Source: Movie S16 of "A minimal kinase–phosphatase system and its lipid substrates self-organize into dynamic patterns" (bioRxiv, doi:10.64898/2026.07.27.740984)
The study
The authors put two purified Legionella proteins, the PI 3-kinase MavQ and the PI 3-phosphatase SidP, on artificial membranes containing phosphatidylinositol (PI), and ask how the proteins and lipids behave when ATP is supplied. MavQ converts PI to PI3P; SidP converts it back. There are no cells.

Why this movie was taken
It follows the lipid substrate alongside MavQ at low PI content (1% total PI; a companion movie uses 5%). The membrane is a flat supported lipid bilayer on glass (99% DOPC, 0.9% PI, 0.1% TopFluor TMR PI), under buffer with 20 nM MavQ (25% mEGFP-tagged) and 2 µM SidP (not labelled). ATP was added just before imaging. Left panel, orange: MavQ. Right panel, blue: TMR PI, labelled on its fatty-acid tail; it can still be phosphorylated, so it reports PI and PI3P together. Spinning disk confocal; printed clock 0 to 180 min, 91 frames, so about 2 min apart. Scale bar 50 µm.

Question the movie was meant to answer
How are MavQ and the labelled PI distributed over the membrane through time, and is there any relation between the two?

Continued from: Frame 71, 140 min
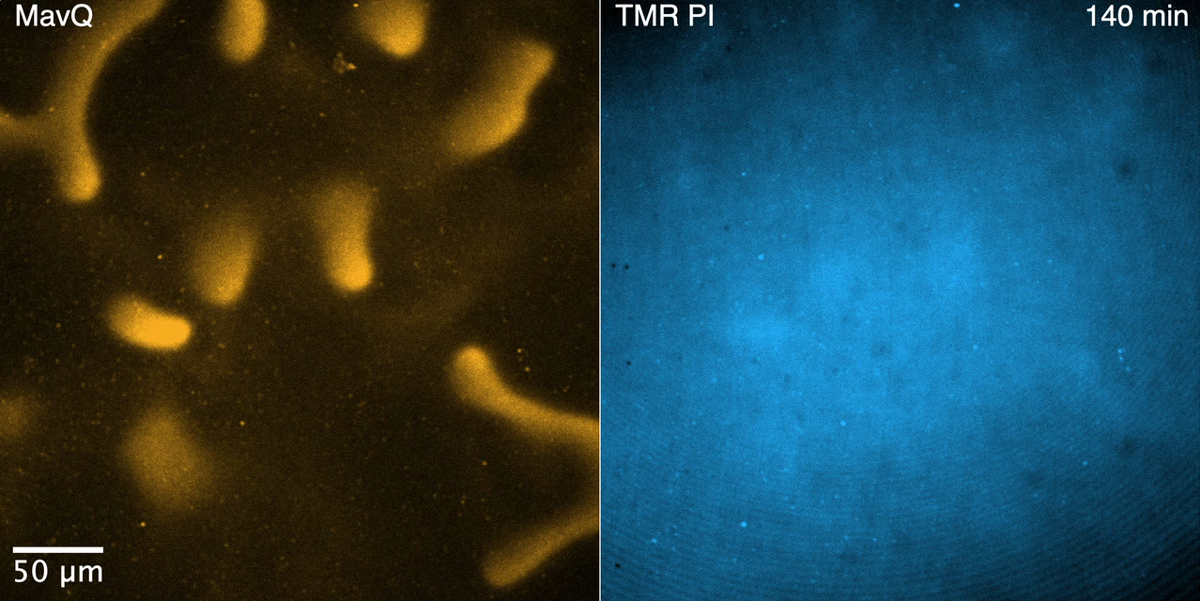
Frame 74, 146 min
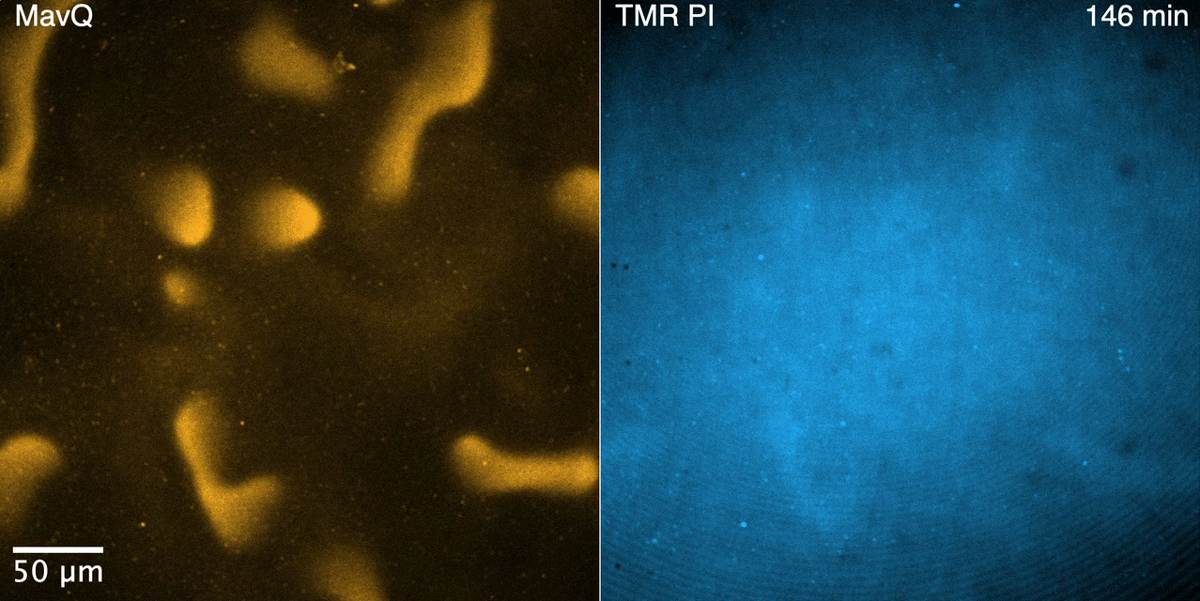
MavQ patches survive here by spreading onto new membrane, not by being dense. The densest comet on the left shrinks to a round spot within 2 minutes and is a dim remnant by 146 min, probably because SidP closed in faster than it could seed fresh PI3P. A top patch collapses similarly and is gone. The two central comets instead travel up and left, and the right one repolarises, its diffuse side turning from upward to leftward. The dim lower-left patch sharpens along its left side by 142 min and becomes an angular wave with its diffuse side toward the upper right. At the right, two converging bands meet and merge into one bar, the lower limb shrinking to a stub and vanishing. A new dim patch condenses near the top by 144 min.

TMR PI beneath the collapsing comet falls from about 9% to 1-2% between 142 and 146 min, lagging slightly behind MavQ's departure, and an angular brightening develops under the new lower-left wave. The lipid therefore follows wave shape as well as position, and disperses once MavQ lets go.

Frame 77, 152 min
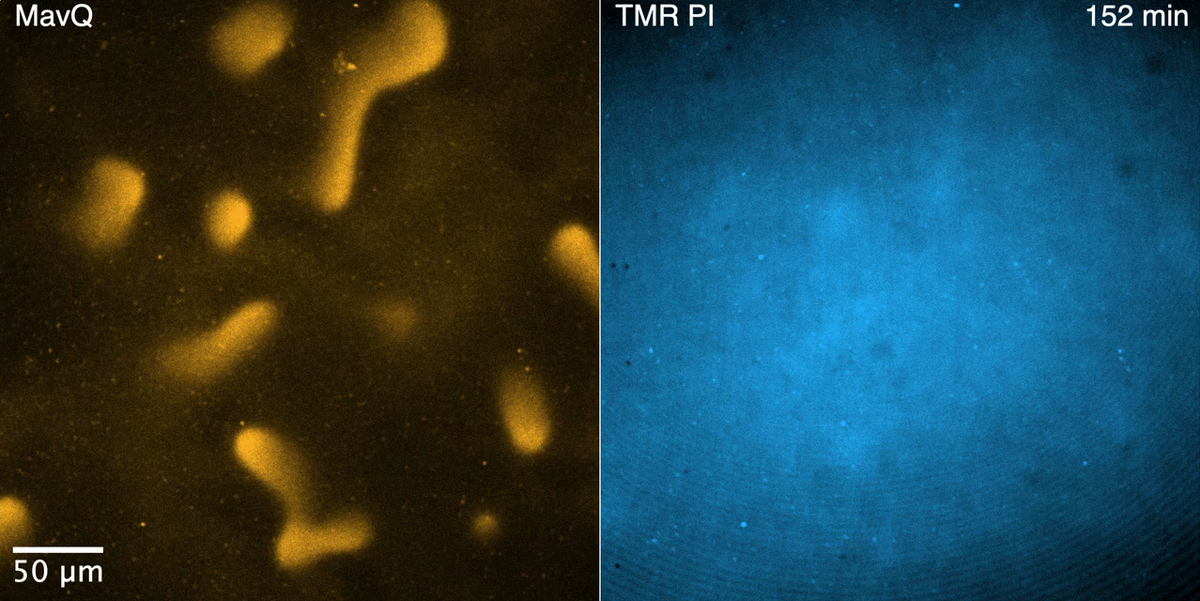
MavQ can rescue a collapsing patch: the dim remnant below the left central comet spreads toward the lower right by 148 min, then repolarises, and by 152 min it is a band about 70 µm long with its diffuse side toward the lower left. Its surviving MavQ probably made PI3P on recovered membrane faster than SidP erased it. At the right, the merged bar tears by 150 min. The piece with an upward diffuse side becomes a comet, while the other, without a clear front, shrinks almost to nothing. The angular wave joins the patch below it by 148 min, then loses that extension while its neck thins. The central comets travel leftward at roughly 5-7 µm/min, the right one losing most of its diffuse side. A faint new patch condenses right of centre.

TMR PI brightens beneath the right central comet, the whole angular wave and, at about 3-4%, the revived band, whose lipid is brightest toward its dense end. The faint new patch has only about 1%. Recovering MavQ thus begins to gather PI and PI3P again within minutes, but the excess is still small where MavQ has only just assembled.

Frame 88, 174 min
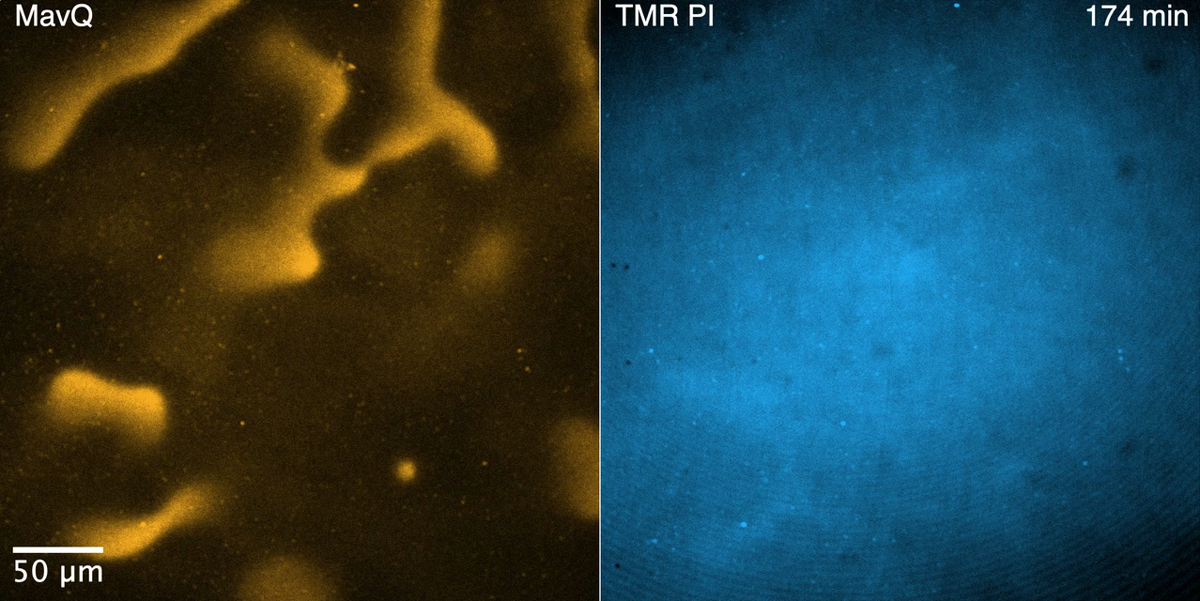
MavQ reorganises into fewer, longer waves: compact patches are eliminated while spreading fronts link into a branched network. Four compact remnants shrink and vanish by 164 min, among them the left central comet, the angular wave's upper piece after its neck pinches, and the patch that condensed right of centre. SidP probably erased PI3P there before it could spread. The other central spot dims but then apparently spreads into a band roughly 90 µm long, so MavQ again recovers by seeding fresh membrane. The arch advances up and left, diffuse side first, at about 6 µm/min. A new dim patch condenses into an hourglass and tears by 166 min; its upper half bridges to neighbouring bands, and its lower half rejoins them by 172 min, probably as PI3P spreads across the gaps.

TMR PI traces the shape of the network, the left band and the upper-left arch, and trails them: membrane just left by dense MavQ stays about 4% brighter after 2 minutes. At 174 min a spot that has shrunk almost to nothing still sits in a wider patch of bright lipid. PI and PI3P therefore outlast MavQ briefly, as expected for lipid that gathers, then spreads by diffusion.

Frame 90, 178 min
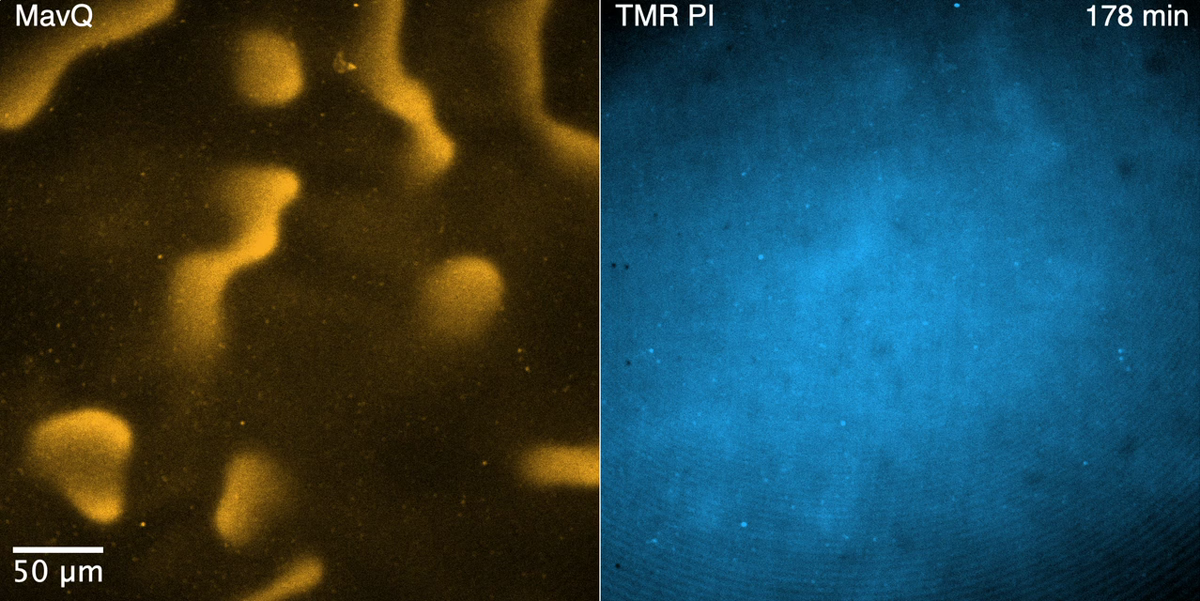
The MavQ network breaks apart within 2 minutes, so its links were transient, as in earlier fusions. The thin bridges go first, probably because SidP erases PI3P there faster than sparse MavQ restores it. The central piece then extends its diffuse end downward and left, the right limb retracts its torn stub, and the upper piece rounds up. At the lower left, a band tears in two by 176 min. Its left half and the bar above it have facing diffuse sides and merge into a wedge by 178 min, the bar's sharp rear moving at about 5 µm/min. The small round spot vanishes, while a dim patch at the right condenses into a comet. Nearly three hours in, ATP still sustains the cycle.

TMR PI follows the separate pieces, at about 6-8% under the central band, the right comet and the wedge, and the streak beneath the lost bridge is gone. Where the small spot vanished, a faint lipid excess of about 3% remains at 176 min and fades into the noise by 178 min. Total PI and PI3P thus gather reversibly under MavQ and disperse within a few minutes of its leaving.

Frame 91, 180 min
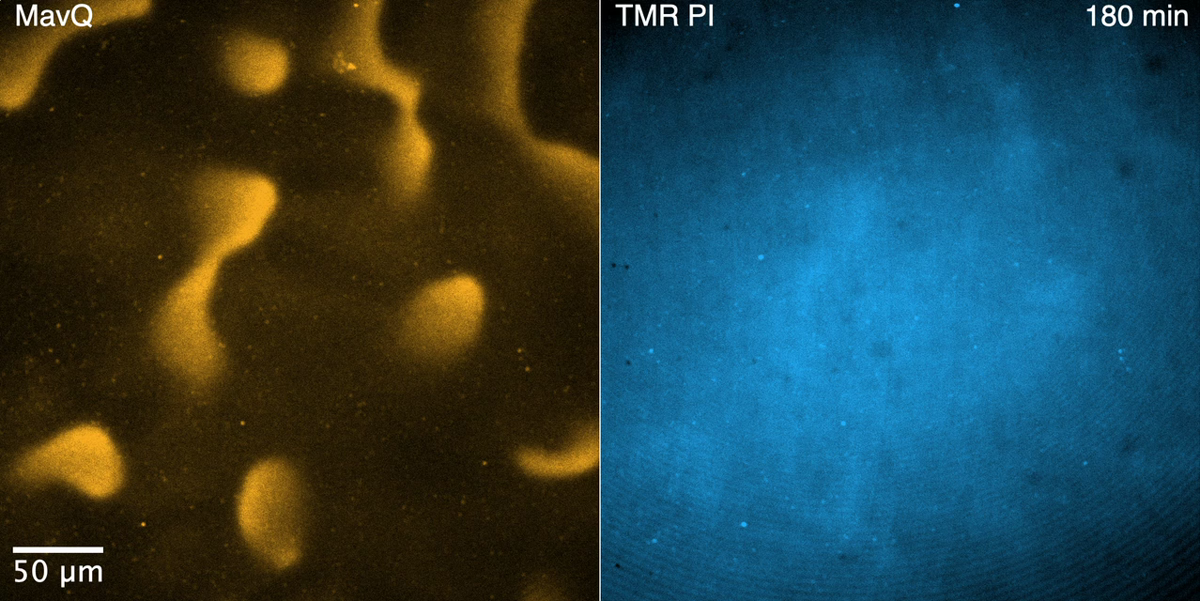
MavQ waves are still travelling at 180 min, so the circuit has not run down. The central band, the upper-right band and the right comet all shift leftward at roughly 5-7 µm/min, sharp rears trailing, while the lower-centre comet moves right, also diffuse side first. Both bands thin into narrow necks without breaking, probably because SidP removes PI3P there while PI3P-dependent recruitment persists in the wider parts. The newly merged wedge loses its lower point and extends a diffuse front to the left, so fusion is followed by repolarisation. The right-edge bar thins to a sharp-backed crescent, and the bottom-edge band is nearly gone from view.

TMR PI shifts too: bright streaks move left with the central and upper-right bands, and the right comet, the wedge and the lower-centre comet each carry a 6-10% excess. Total PI and PI3P are therefore still being gathered under dense MavQ at 1% PI, and carried along as the waves move. Conversion between PI and PI3P alone would not do this.

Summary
MavQ makes PI3P, which helps recruit more MavQ, while SidP erases it. On this 1% PI bilayer, that opposition fits what developed: MavQ was nearly uniform at first, bound broadly but briefly at 18 min, and formed rings and crescents by 24 min. Polarised comets followed, and by 72 min travelling waves. Waves led with a diffuse side and ended in a sharp, dense rear, typically moving at 4-10 µm/min and somewhat slower late on. MavQ probably builds up as PI3P spreads ahead, then detaches where SidP catches up; neither SidP nor PI3P was seen directly. Membrane crossed earlier hosted MavQ again within about 20 min. From 96 to 180 min, waves broke, fused, repolarised, collapsed and arose anew without settling, so the circuit still had usable ATP at the end. TMR PI stayed continuous, but from about 26 min it was enriched by several per cent under MavQ patches and moved with them.

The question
The movie answers yes to a relation. MavQ is uniform at 0 min, then forms dynamic travelling patches through 180 min. TMR PI covers the whole membrane, with a weak pattern on top: about 3-10% brighter under established patches, more where MavQ is denser, and little or nothing under faint, newly formed haze. The lipid trails MavQ. Membrane just left by dense MavQ stays about 3% brighter 2 minutes later, membrane about to be covered is about 1% dimmer, and at equal MavQ density the rear holds more lipid than the freshly covered front. Bleed-through would copy MavQ instantly, so it does not explain this. In companion movies TMR PC at 1% PI, and TMR PI at 5% PI, are instead about 2-3% dimmer under dense MavQ. The gathering therefore seems to need a substrate lipid in short supply. Phosphorylation alone would not brighten the tail label, so PI plus PI3P is being gathered reversibly; their separate shares are not visible. Early saturation and uneven illumination limit sensitivity, especially at the field edges.

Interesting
1. The waves have a gradual front and an abrupt rear. This could mean slow self-recruitment followed by delayed, switch-like SidP takeover. The shape and direction are well supported; the mechanism is a guess. Imaging labelled SidP and a PI3P sensor together, and titrating SidP, would test the order of events.

2. Density does not ensure a patch's survival. Compact, bright patches often vanish, yet some recover after regaining a diffuse front (116, 140, 152 min). Survival may depend on reaching recovered membrane. Confidence is moderate, because patches were followed at 2-minute intervals. Tracking many patches faster, and using patterned barriers to block fronts, would test this.

3. Tail-labelled PI gathers with a delay and briefly outlasts MavQ, for example at 110 and 176 min. MavQ may hold PI3P and sweep it along, enriching the rear and slightly depleting membrane ahead, until the lipid diffuses away. Confidence in the enrichment and lag is high; that MavQ binding is the cause is a guess. FRAP inside and outside patches, a MavQ mutant unable to bind PI3P, and a PI titration between 1% and 5% would test retention and find where gathering gives way to exclusion.

